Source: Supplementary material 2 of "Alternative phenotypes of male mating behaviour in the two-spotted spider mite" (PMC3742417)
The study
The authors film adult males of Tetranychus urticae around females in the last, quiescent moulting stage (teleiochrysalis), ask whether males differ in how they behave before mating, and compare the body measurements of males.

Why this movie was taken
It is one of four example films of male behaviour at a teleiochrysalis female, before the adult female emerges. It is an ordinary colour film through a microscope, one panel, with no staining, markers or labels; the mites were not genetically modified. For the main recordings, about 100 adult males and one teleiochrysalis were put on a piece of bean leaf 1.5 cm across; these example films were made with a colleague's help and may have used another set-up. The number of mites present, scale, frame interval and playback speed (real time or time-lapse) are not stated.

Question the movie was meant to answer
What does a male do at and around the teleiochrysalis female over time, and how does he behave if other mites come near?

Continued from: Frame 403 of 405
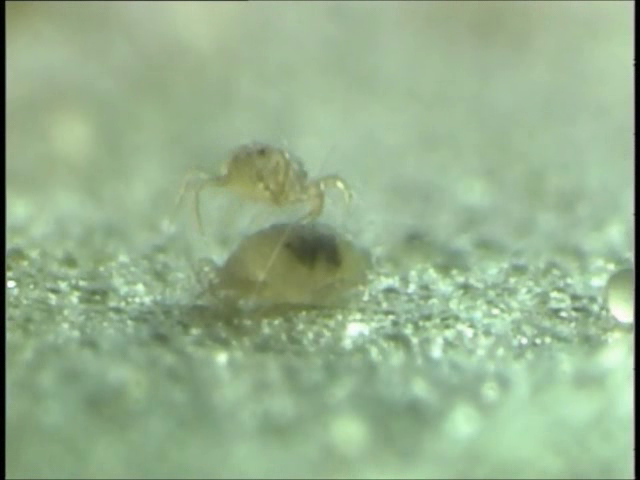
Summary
A male guards a quiescent female because, as other work shows, the first mating usually fathers her daughters (PMC10391926). He starts with his forelegs over her back (frame 1) and, assuming he is the same animal throughout, keeps returning to that post. He turns toward a mite that stands close behind him (frames 4-6), then turns or climbs down repeatedly (to frame 78), and makes three out-and-back trips of about a body length (frames 78-125, 194-232 and 232-275).

Other mites pass without clear contests (frames 125-194). A slim probable rival reaches her by frame 232; the two rear up with forelegs meeting over her (frames 235-238), and the guard probably lunges across her as the rival is displaced (frames 239-240). A later intruder, more densely fed, probably touches his hind leg (frame 333); he reverses to face it by frame 343, and it backs off. It later crosses in front of her and leaves by frame 403, with him still over her.

The female shows no visible moult. Playback is captioned 14×, so the behaviour was slower in life.

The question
The movie answers this partly. The male mostly rests his forelegs on the teleiochrysalis, re-inspects her, and makes short trips but returns (frames 1, 125, 275). He usually lets passing mites go without attack (frames 157-158, 166-167, 194). When a mite reaches her or comes within leg's reach, he faces it and raises his forelegs (frames 232-240, 341-343), and he does not chase it when it leaves (frame 403).

Whether a blow ended the contest, the intruders' sexes and the guard's continuous identity are not clear, because mites are unmarked, often blurred and sometimes out of view; dark gut contents do not reveal sex. One male at one female also cannot show whether males differ, and the film ends before moulting or mating.

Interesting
1. He answers challengers at close range as a fighter would. In this species, other work separates fighters from sneakers, which guard but do not fight when challenged (PMC5513254). Confidence is moderate for fighter-like behaviour here and low for a fixed type. Touching individually marked guards with a standard male on a brush, repeated as they age and at different densities, would test how consistent the response is.

2. The guard leaves and returns three times, sometimes with no visible rival. This could be patrolling that balances detecting rivals against leaving her uncovered. Confidence is moderate for the pattern and low for its purpose. Marked males filmed from above at different rival densities would show whether trips change with risk.

3. His strongest responses came at very close range, which may mean that touch triggers defence and spares him costly reactions to passers-by. Confidence is low to moderate, since depth is uncertain and he also turned as two blurred mites passed without visible touch (frames 51 and 184). Presenting a fine hair, a dead male, male scent or leaf vibration separately at set distances would separate the cues.

